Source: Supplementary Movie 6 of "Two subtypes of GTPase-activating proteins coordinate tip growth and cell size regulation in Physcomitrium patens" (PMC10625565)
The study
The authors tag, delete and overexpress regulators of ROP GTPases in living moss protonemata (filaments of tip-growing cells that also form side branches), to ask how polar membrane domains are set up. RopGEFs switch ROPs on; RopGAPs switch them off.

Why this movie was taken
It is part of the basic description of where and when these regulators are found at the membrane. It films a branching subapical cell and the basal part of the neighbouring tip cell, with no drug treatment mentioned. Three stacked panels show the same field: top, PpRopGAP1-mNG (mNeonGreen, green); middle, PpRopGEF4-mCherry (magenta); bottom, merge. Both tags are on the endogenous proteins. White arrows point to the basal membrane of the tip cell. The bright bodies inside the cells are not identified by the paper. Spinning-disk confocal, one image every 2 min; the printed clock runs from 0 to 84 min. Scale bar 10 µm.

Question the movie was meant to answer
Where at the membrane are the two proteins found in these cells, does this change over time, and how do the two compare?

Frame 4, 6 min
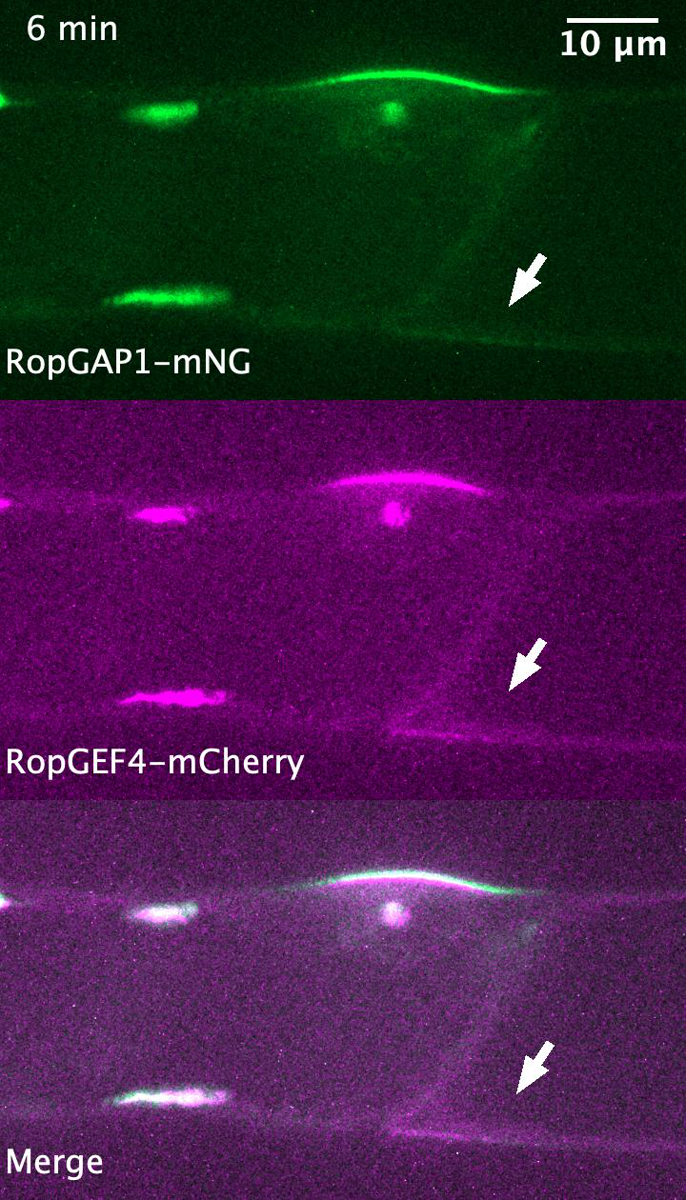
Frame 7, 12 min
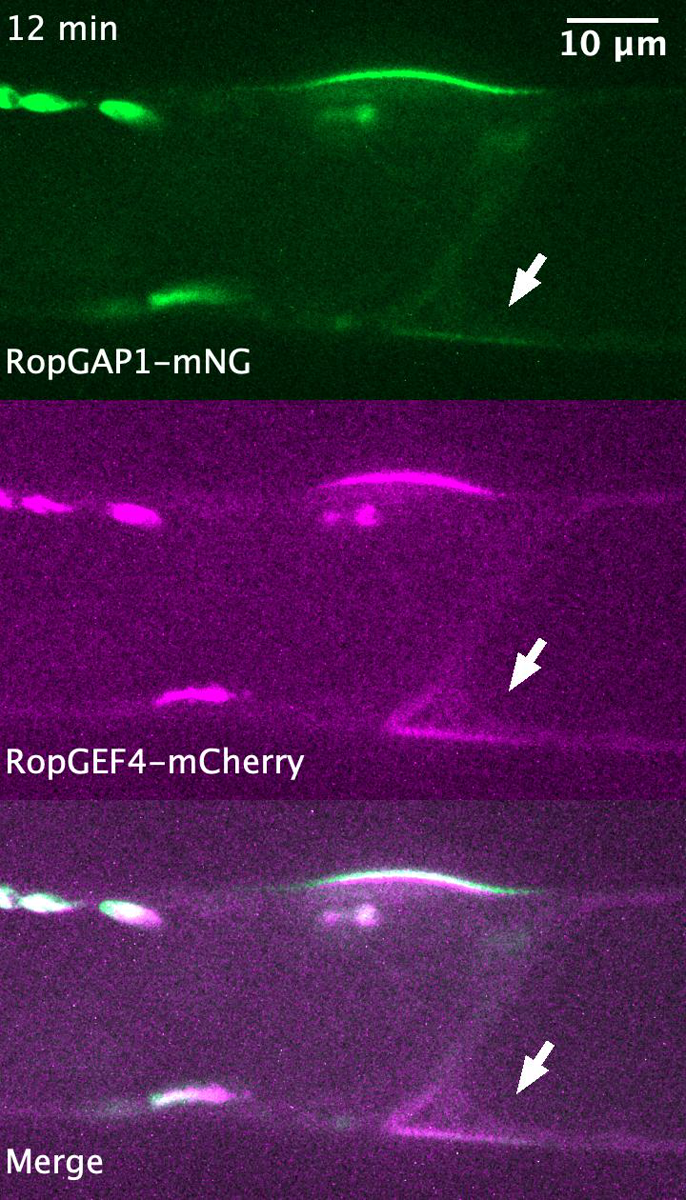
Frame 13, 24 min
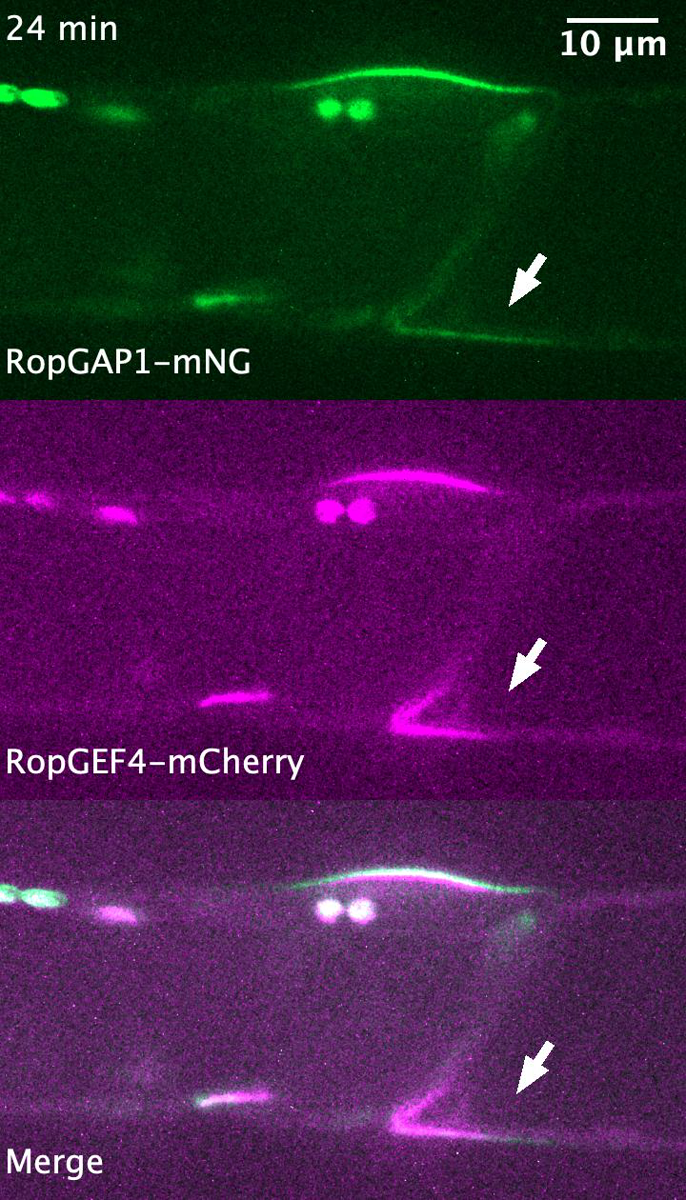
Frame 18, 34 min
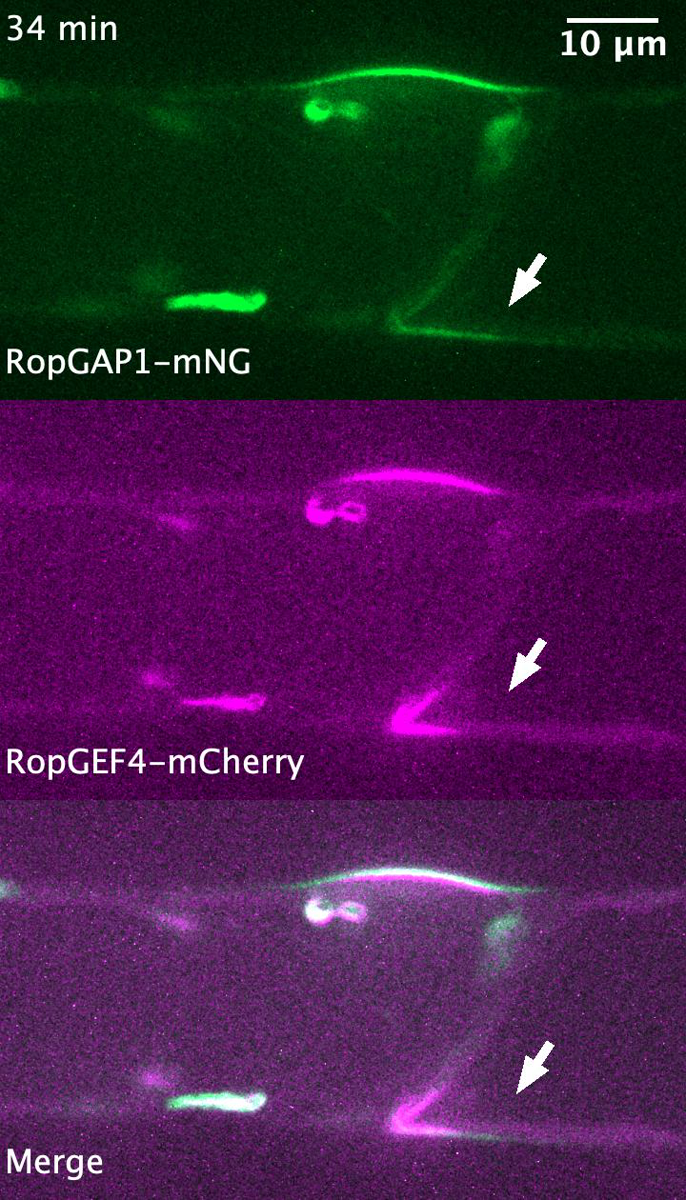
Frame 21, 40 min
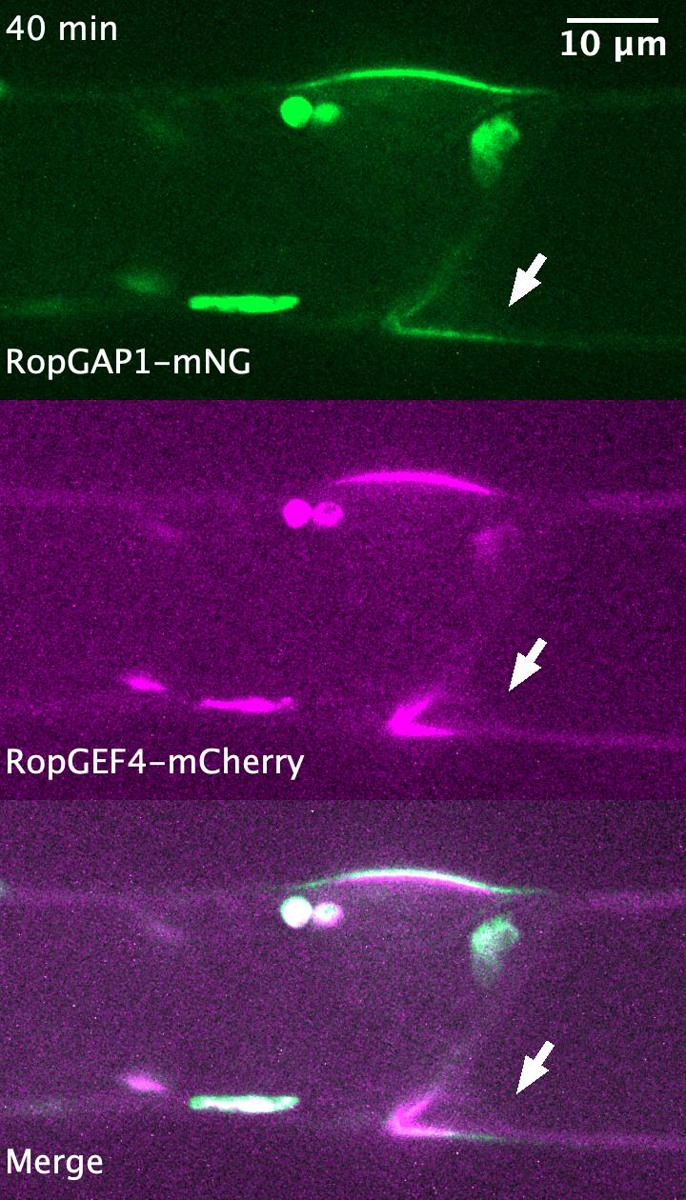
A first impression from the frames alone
RopGEF4 leads and RopGAP1 lags through one complete rise and fall of a polar domain. RopGEF4 lines the corner by 6 min and is strong by 12–24 min. It shrinks from about 40 min and loses its peak between 52 and 60 min. RopGAP1 at the same membrane builds slowly, is strongest at about 56–58 min while RopGEF4 collapses, and decays over the next 10–20 min. Opposite trends in one place, with the branch cap steady, argue against bleaching or defocus. Inference: this single pulse looks like an activator followed by a delayed inhibitor, with RopGAP1 perhaps held by active ROP, but ROP activity is not imaged.

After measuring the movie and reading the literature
Switch-on protein arrives first; switch-off protein outlasts it
At one corner of one moss tip cell, a protein that activates ROP switches gathers and vanishes within an hour, while one that inactivates them builds up later, peaks as the first collapses and then fades; the paper already reports this order and plots it.

What could not be tested comes first: no movie that I opened shows a second transient domain with both proteins, ROP activity is not imaged, and no mutant movie follows such a domain. Within those limits, the observation is real in 1 of 1 event, and the paper already reports it.

In the lower basal corner of the tip cell, RopGEF4 rises within 6 min, fills the corner by about 24 min, holds to about 48 min and is gone by 60 min. RopGAP1 starts later, climbs for nearly an hour, peaks at 56-58 min when RopGEF4 is already below half, and fades by about 75 min. Half-rise is about 21 min later for RopGAP1 and half-fall about 11 min later, so the delay is not one fixed value. RopGEF4 is clipped in the display, so its exact peak is unknown; the less clipped outer wall gives the same order. The branch cap is less steady than the first reader said: its centre is partly clipped and its RopGEF4 shoulder rises by more than half before falling. Because it rises while the corner falls, bleaching or general focus loss still cannot explain the opposite trends.

The paper says that RopGAP1 comes much later than RopGEF4, shows this same cell (Fig. 2d), plots a shorter event with a delayed fall (Fig. 2e) and measures the appearance lag in 10 events (Fig. 2f). In Movie 5, ROP4 and RopGEF4 rise and fall nearly together in 1 event. At the growing tip in Movie 2, the two proteins fluctuate without a lag, so the delay should not be extended beyond transient domains.

The interpretation is half supported. Recruitment by active ROP is backed by the paper's CRIB mutants. That RopGAP1 ends the domain is untested; the authors favour reinforcement. RopGEF4 is lost first on the outer wall, at RopGAP1 levels of 18-28 units, and last in the corner, at 70-77. That speaks against one absolute threshold, but relative to local maxima the gap is smaller, so inhibition is not excluded.

The detail that I did not find in the paper is spatial: the RopGEF4 patch contracts from about 12.5 um to under 3 um while the RopGAP1 zone stays near 10-11 um until 60 min. It is one cell, threshold-dependent, and the paper already knows that RopGAP1 covers a wider zone at the tip and that these domains can move. Delayed GAPs are known in animal Rho waves. I score the finding low: correct, but published. The useful next test is RopGEF4 domain lifetime in the existing ropgap mutant.

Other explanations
1) RopGAP1 is the delayed inhibitor that ends the GEF4 domain (finding's reading). Needed tests: GEF4 domain lifetime in ropgap or GAP-dead lines; not available in these movies or, in what I read, in the paper. For: GAP is highest as GEF falls; GAP feedback is known in animal Rho waves. Against: GAP at GEF half-fall is 18-28 units on the outer wall but 70-77 in the corner, so no common absolute level; yet as a fraction of local maximum it is 0.49-0.78 vs 0.92-0.99, a smaller gap, so a relative or ratio threshold is not excluded. The paper finds local inactivation by RopGAPs not essential for polarity and thinks RopGAP1 reinforces domains. ~20%, untested.
2) GEF4 loss has another cause (contraction into the corner, competition with the branch cap, cytoplasm pulling away from the corner) and GAP follows slowly. The cap's RopGEF4 shoulder rises as the corner falls, but it falls later too; 1 cell. ~45%, compatible with the best explanation, untested.
3) Clipping, bleaching or focus as whole cause: <5%; the less clipped outer wall and the fall show the same order, and trends are opposite at 48-58 min.
4) Fluorophore maturation or bleed-through: <5%; opposite trends, but no tag swap exists to exclude it.

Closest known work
Nearest, opened: PMC10625565, the source: same cell, same order, quantified in 10 events. Left over: only the decay-phase detail (position-dependent lag, inward retreat) in 1 event.
PMC12043234 (passages opened): Arabidopsis GEF8/9/11 form transient polar domains of 2-12 min before pollen germination that can shift sideways; no GAP timing in the passages read.
PMC10659369 (passages opened): Drosophila Rho waves; delayed negative feedback, often needing a GAP, ends Rho pulses; same logic, other kingdom.
PMC10813580 (passages opened): ROP4 tagging in the same moss; no transient-domain timing found.
PMC9206115 (abstract only): RGA-3/4 GAP 'chases' Rho waves.
PMC6070580 (abstract only): ROPGEF4/7 and ROPGAP3/4 set xylem ROP domains by reaction-diffusion.

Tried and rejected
First drift and cap boxes lay below the cap and caught moving bodies; cap redone in a check by following its ridge. Cross-wall profiles gave the same order but the neighbouring background moves, so not used for lags. Merge panel as an unclipped source: also clipped. Linear lag model: poor fit, early-only fit unconstrained. Lag at the growing apex: zero lag; raw intensity shares focus changes, and the left-right ratio gave r -0.49 at +6 min, uninterpretable. The outermost bins (10.5-12 um) gave GAP half-falls of 65-72 min on weak signal (amplitude 19-27) and are not relied on.

